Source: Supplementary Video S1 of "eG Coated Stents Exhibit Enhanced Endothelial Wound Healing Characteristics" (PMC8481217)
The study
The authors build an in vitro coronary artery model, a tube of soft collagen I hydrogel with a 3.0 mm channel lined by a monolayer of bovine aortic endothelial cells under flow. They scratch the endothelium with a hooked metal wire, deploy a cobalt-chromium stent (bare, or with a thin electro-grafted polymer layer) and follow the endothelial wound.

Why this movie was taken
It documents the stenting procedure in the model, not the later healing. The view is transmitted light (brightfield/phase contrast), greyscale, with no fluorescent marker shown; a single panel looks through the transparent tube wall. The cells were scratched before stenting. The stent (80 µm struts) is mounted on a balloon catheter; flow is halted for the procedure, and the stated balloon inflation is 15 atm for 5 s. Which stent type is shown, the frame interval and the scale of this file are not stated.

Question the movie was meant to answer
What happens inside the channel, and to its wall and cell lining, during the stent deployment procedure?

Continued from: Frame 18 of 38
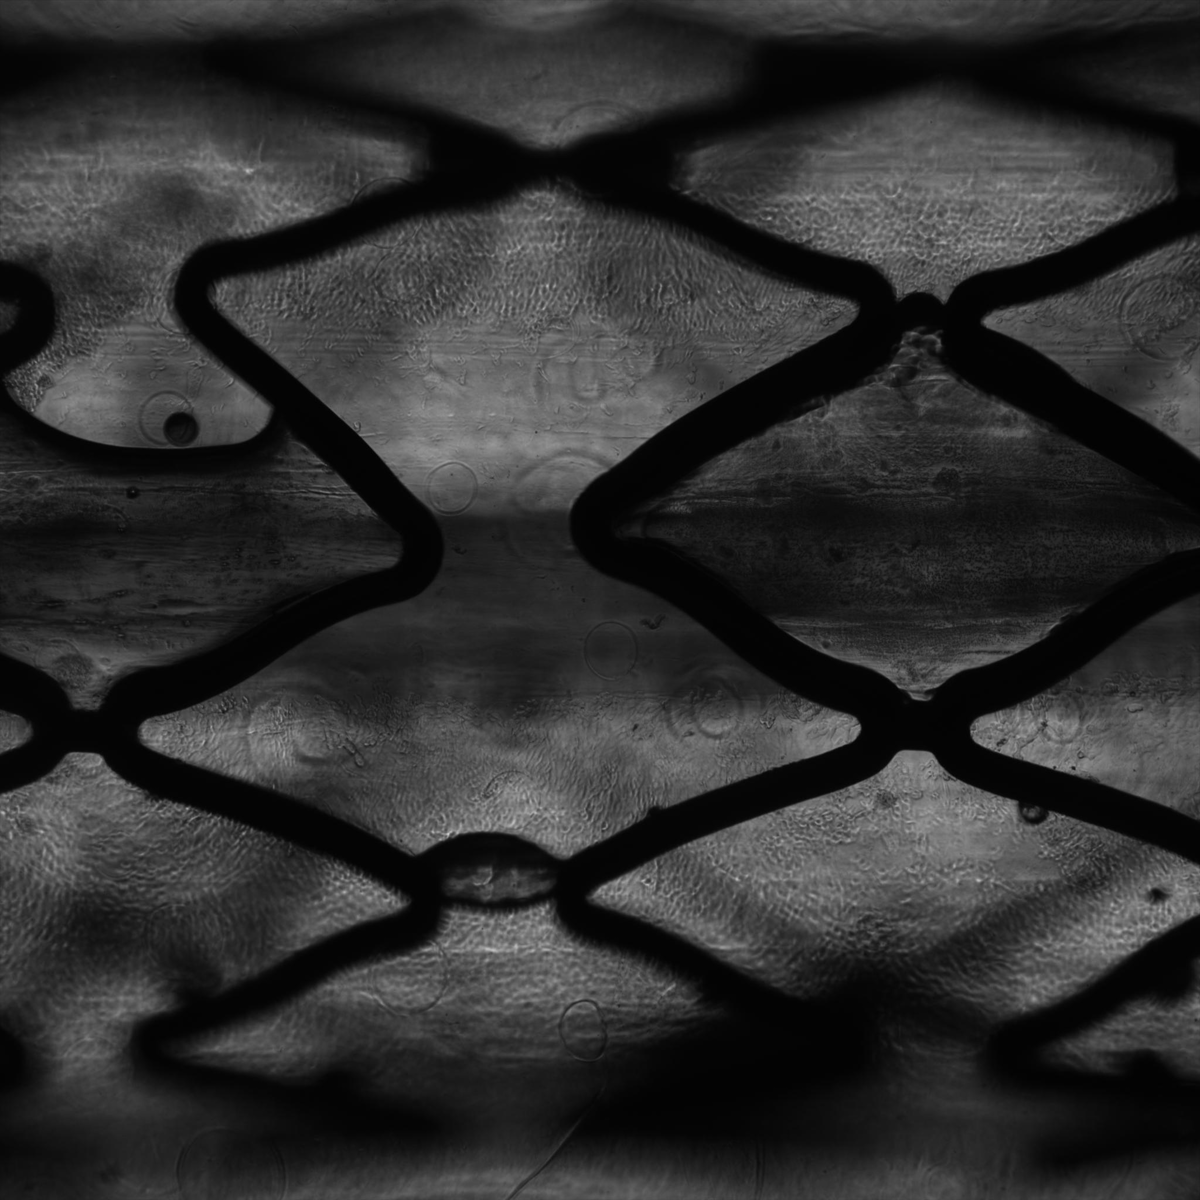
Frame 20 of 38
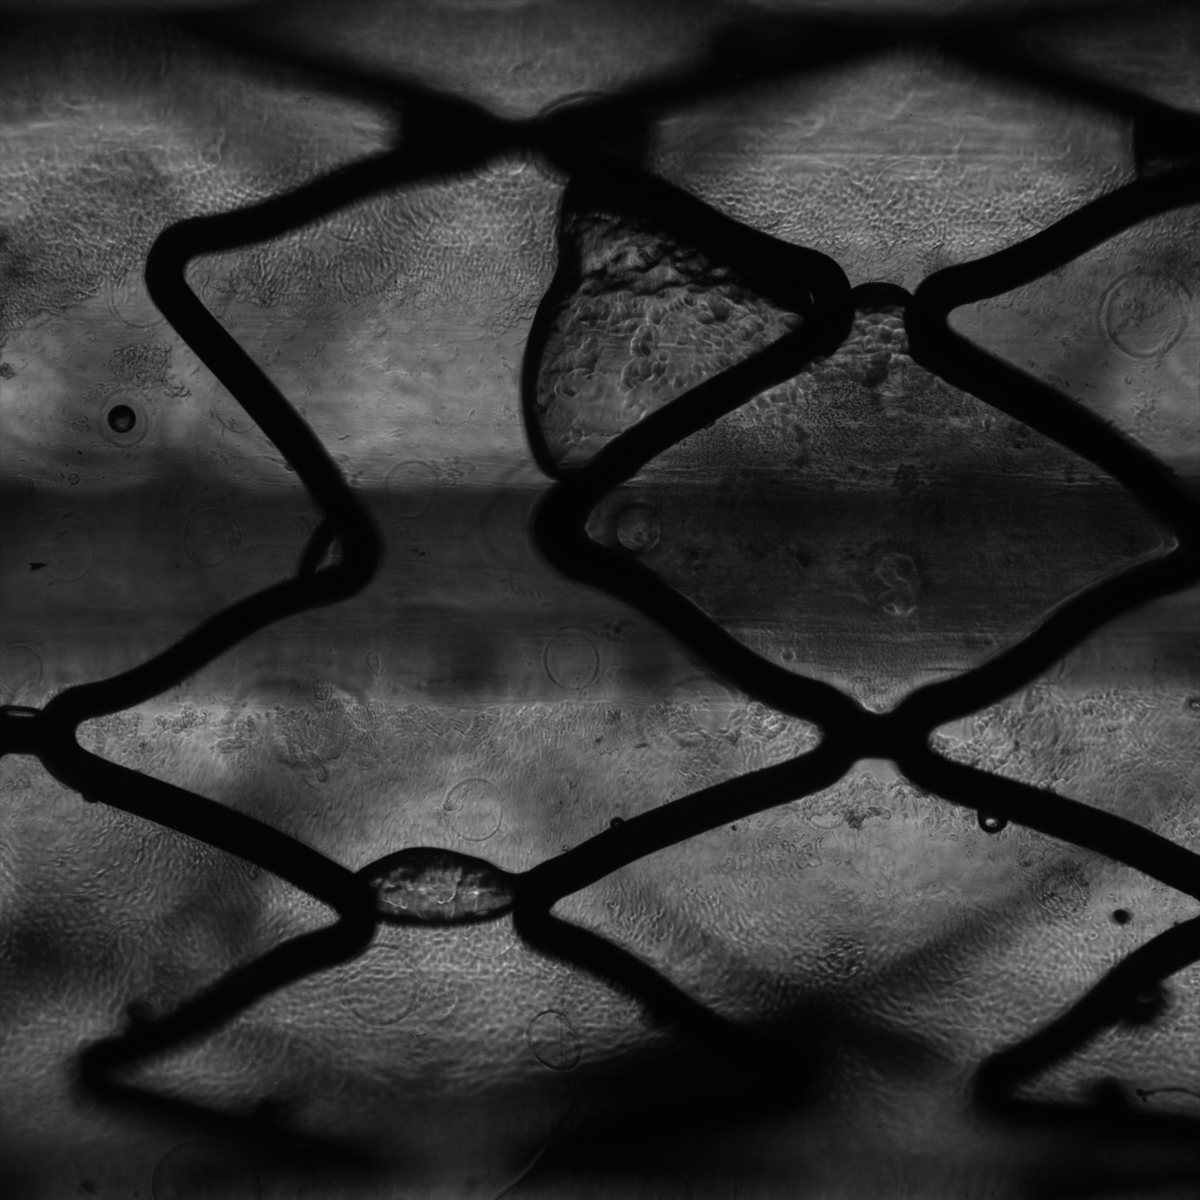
The balloon is still widening the stent, and the collagen wall is now clearly dilating with it. The mesh spans roughly 6–7% more, and the channel's borders move out by about 70 µm on each side from their original places, so the struts are pressing firmly on the gel. A mound of cells on the better-preserved side shifts outward by some 60 µm, though gel defects nearer the borders move less, perhaps because they lie deeper. The cobblestone also loses contrast in places, probably because wall and cells have moved relative to the focal plane, so fainter cells there need not mean loss. The stent slides about 0.1–0.15 mm axially and gel defects follow by up to about 0.1 mm, which fits frictional drag.

On the sparse side a raft of rounded, joined cells, roughly 0.2 mm across, appears on the bared matrix where none lay before. It is probably torn sheet released from beside a strut and carried in as medium refilled the space left by the larger air pocket, which disappears as it arrives.

A new, probably air-filled pocket emerges beside a strut junction and grows across the wound margin, so air is not permanently pinned to its struts. Its interior looks embossed, even over matrix that had carried few cells, so the relief is probably droplets or gel surface as much as cells. Drying and surface tension could still harm any cells there. Elsewhere, packed endothelium persists between struts, and the opposite margin's clumped cells are visible again.

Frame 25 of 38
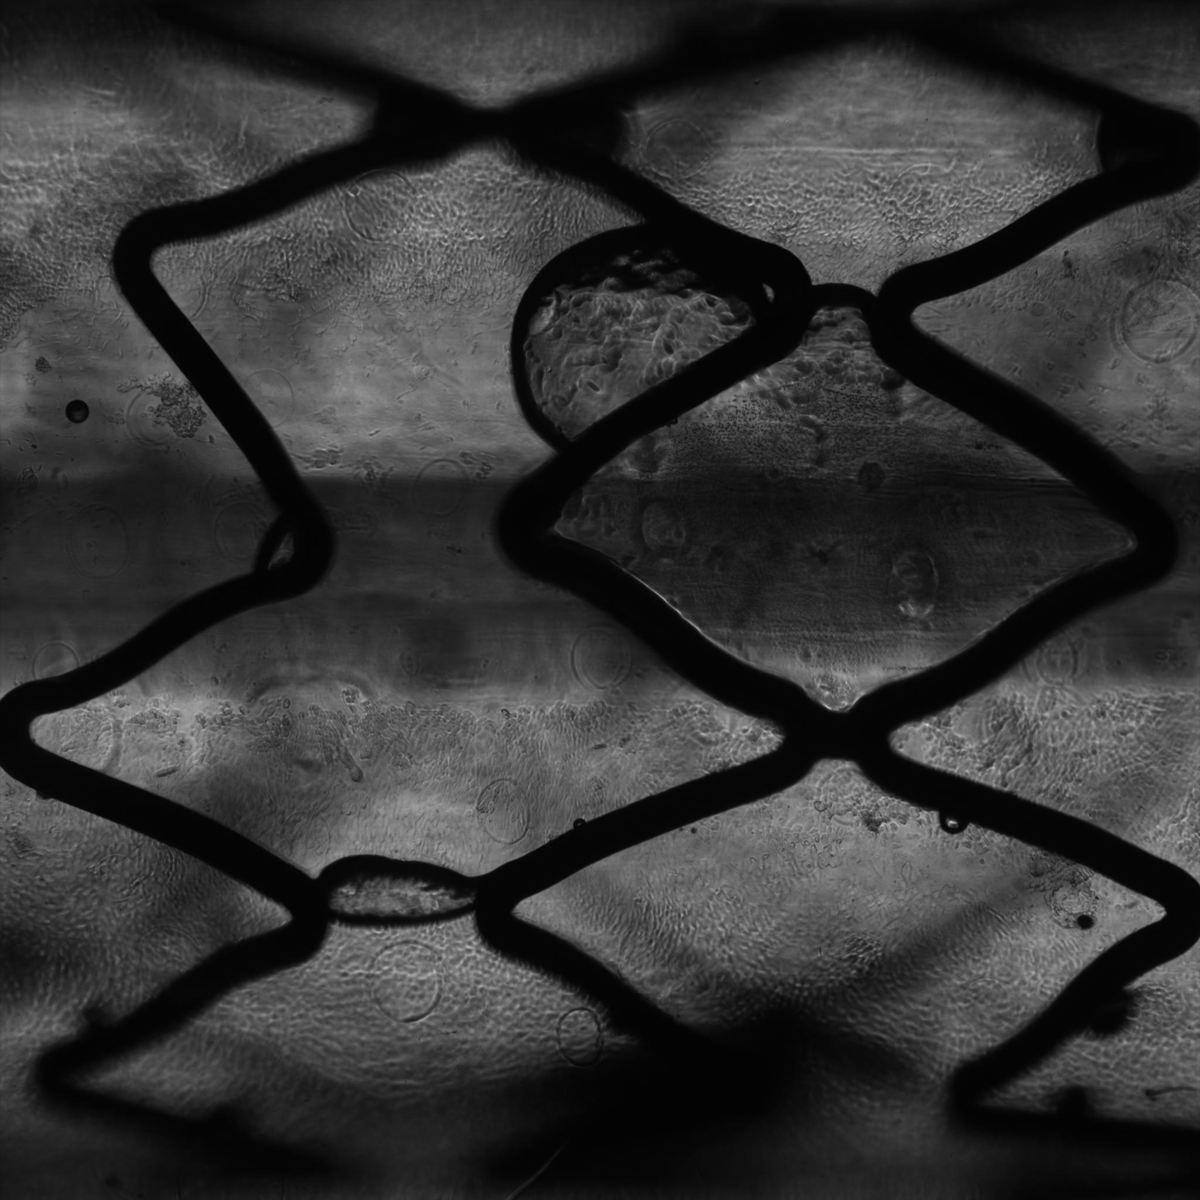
The balloon reaches a plateau against a dilated wall. The stent widens only another 1–2%, early in the interval, and then holds. The channel's borders have left the view on both sides, so the collagen is stretched outward by roughly 0.1 mm or more per side. The opened mesh still slides about 0.1 mm axially, slowing as it goes. The collagen and its adherent cells shift the other way: many gel defects and the better-preserved wound margin move roughly 60–90 µm, others less. The struts are therefore slipping along the gel even while they press on it. Elastic recoil of previously dragged collagen could explain this, though bulk gel movement could too.

Packed endothelium persists between struts despite this slip. The loose raft of cells on the sparse side instead rolls up into a compact clump and shifts sideways relative to nearby defects. The torn sheet is held together by its junctions but is free of the matrix, and is probably stirred by the medium. The large, probably air-filled pocket peels away from one strut and rounds up, as surface tension would drive. The area it leaves still carries a packed sheet, so the retreating interface has not visibly stripped those cells. Any crushing beneath the metal remains hidden.

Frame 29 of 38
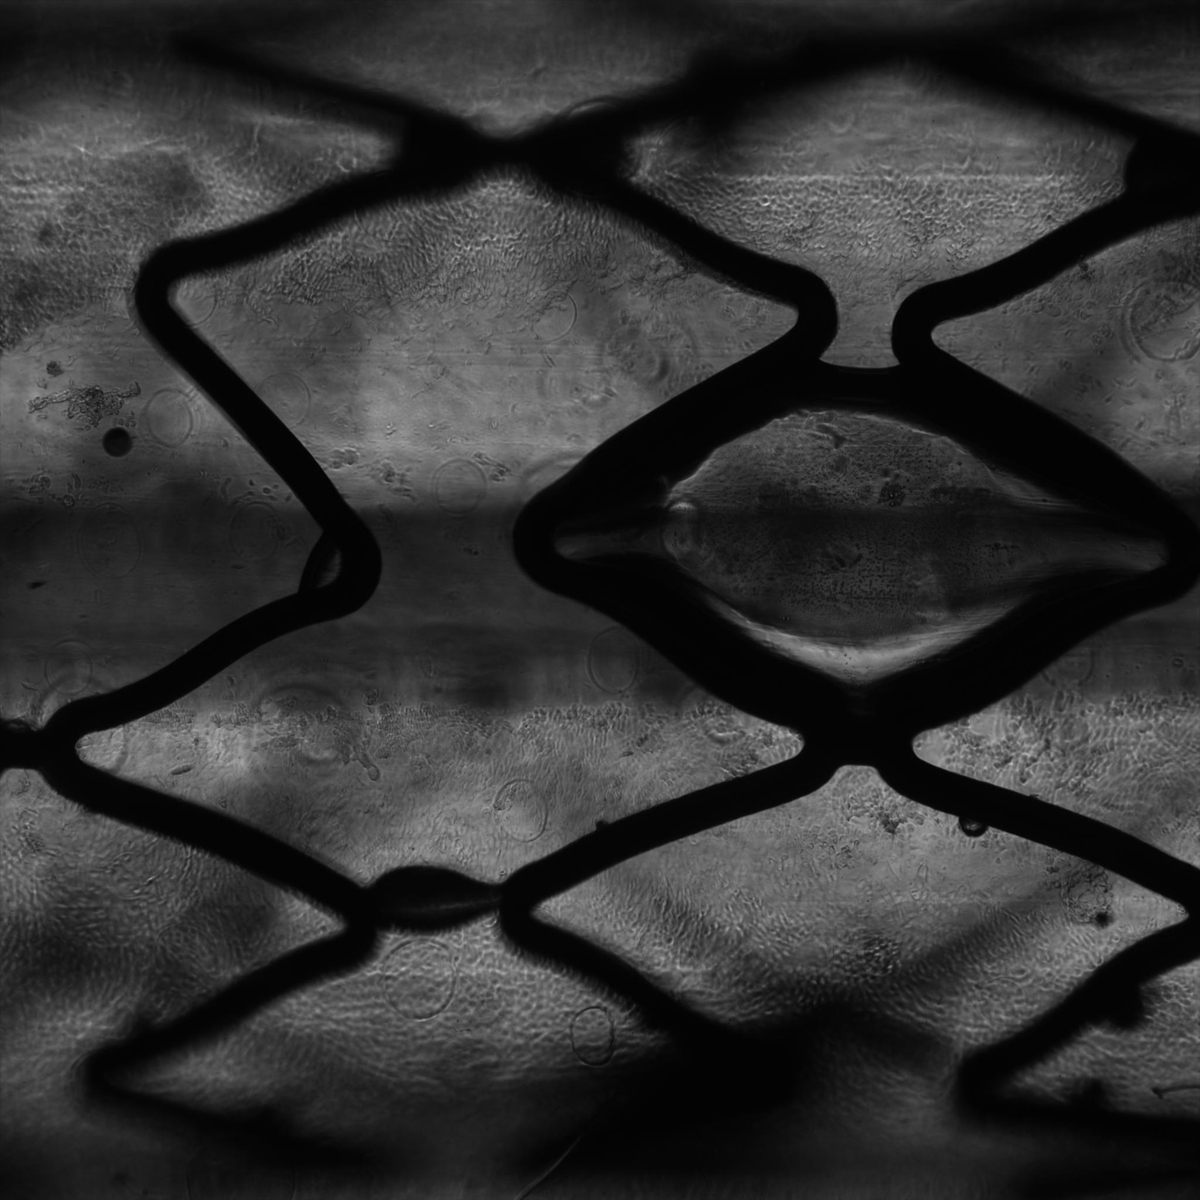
The balloon has probably begun to deflate, letting the stent settle back slightly. The mesh narrows by roughly 3%, mainly by the sparse-side row moving inward, with an axial jump of just under 0.1 mm late in the interval. This fits elastic recoil of the metal and of the stretched collagen around it, though a device tilt could mimic it. Gel defects follow axially by a smaller amount, with little inward movement. The catheter shadow persists.

Air probably lay flattened between balloon and wall. The pocket beyond the strut empties first; then the air inside the neighbouring diamond cell rounds away from its struts, its rim thickening as if the gap were deepening. Medium thereby rewets the wall. The uncovered sparse-side matrix carries few cells, like its neighbourhood, while the packed margin just behind it is intact. The embossed relief seen through the air was therefore largely not cells, though loss of a few to the moving interface cannot be excluded.

Packed endothelium and the opposite wound margin persist. The loose clump drifts roughly 0.2 mm against the stent's motion, confirming detachment and suggesting local flow.

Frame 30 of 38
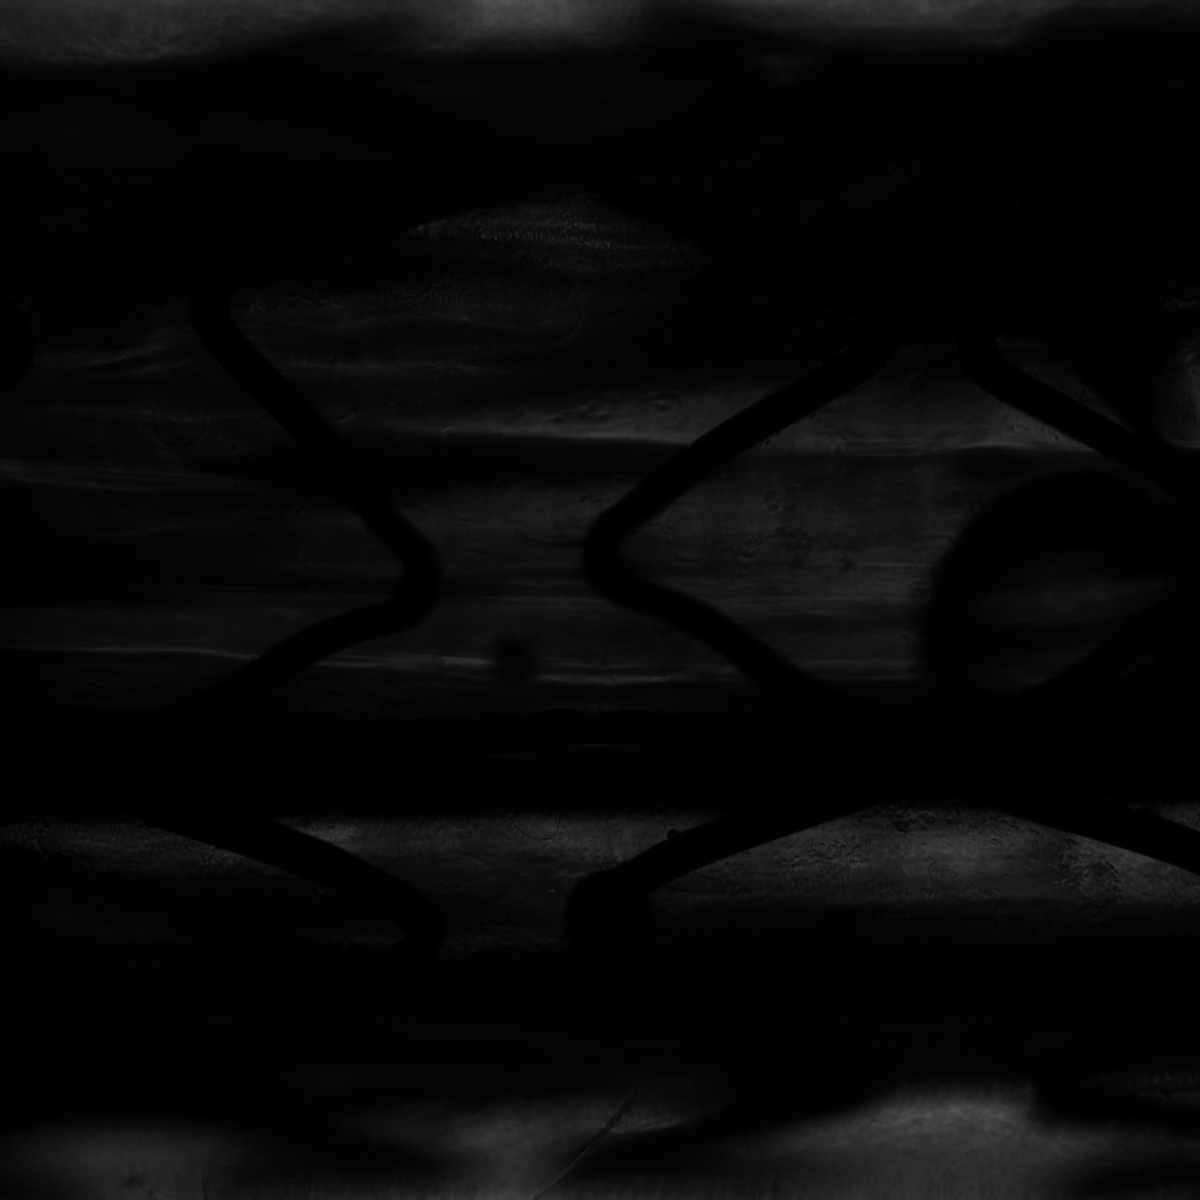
The balloon is now clearly deflating, which supports the earlier inference, and the stent stays open without it. A dark, axially streaked body blocks most light across the channel, as expected if the slack balloon is collapsing into pleats. The gel outside stays bright, so general lamp dimming is unlikely. The mesh narrows only another 2–3%, consistent with small elastic recoil around a plastically set shape.

Deflation also tugs the stent: it moves about 0.15–0.2 mm axially and slightly sideways, probably because balloon folds still cling to it. The collagen follows by only about 50 µm where a defect can be tracked, so struts again slip over the wall.

The air in the diamond cell rounds into a bubble, supporting release from confinement between balloon and wall. The lens-shaped pocket bridging two crowns disappears.

Faint packed-cell texture and a clump near the better-preserved margin remain, arguing against wholesale peeling there. Most of the lining, and the loose clump, are too dark to assess.

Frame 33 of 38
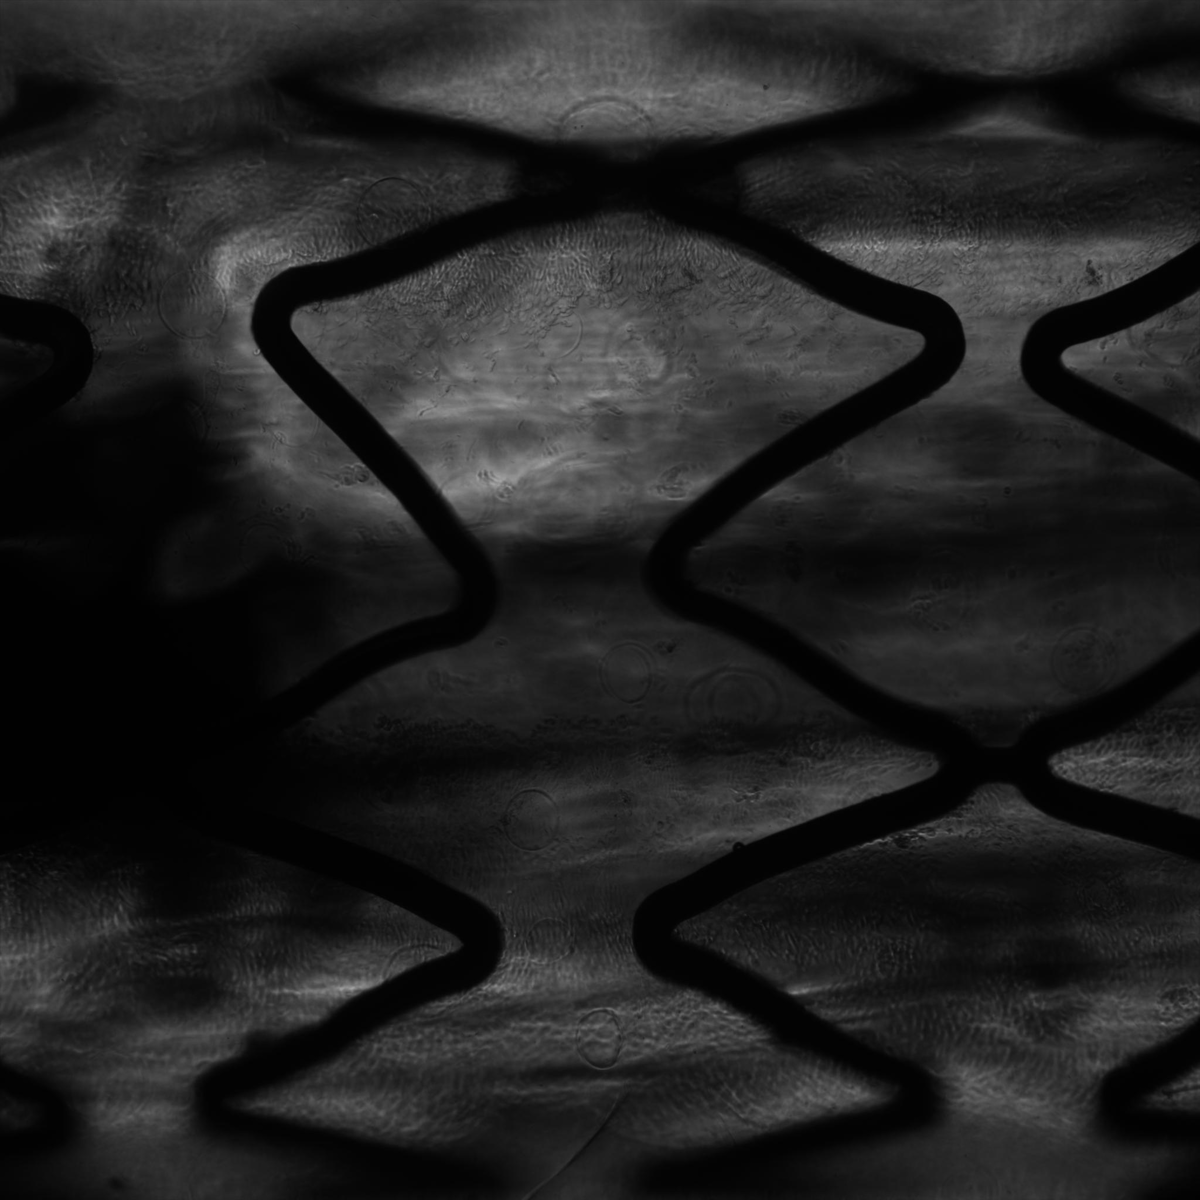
The stent now holds itself open while the slack balloon is probably being cleared from it. Light returns across the channel, yet axial streaks persist. A blurred body in the lumen moves roughly 0.5–0.6 mm per frame along the axis, opposite to the stent's own drift, so it may ride on the balloon or be debris swept by displaced medium. A dark, round-ended mass later enters from the end it was heading for; it may be the balloon's tapering part or another air bubble. The diamond cells keep nearly their size, so elastic recoil has almost finished. The mesh moves another 0.15 mm or so axially, mostly early, while gel defects barely follow: struts still slip over the collagen.

With better light, packed endothelium reappears on both sides, strengthening the case against wholesale peeling. Both ragged wound margins remain about 1.1 mm apart, so deployment has not visibly widened the lane. Inside the lane, a small cluster of rounded cells comes back into view beside a strut. It lay at this spot before the device arrived, so even these scratch remnants have stayed attached through inflation. The loose clump on the sparse side is no longer seen there; it has probably been washed away or lies under metal. The large air bubble leaves the view. Cells beneath the struts remain unseen, and persistence alone does not prove viability.

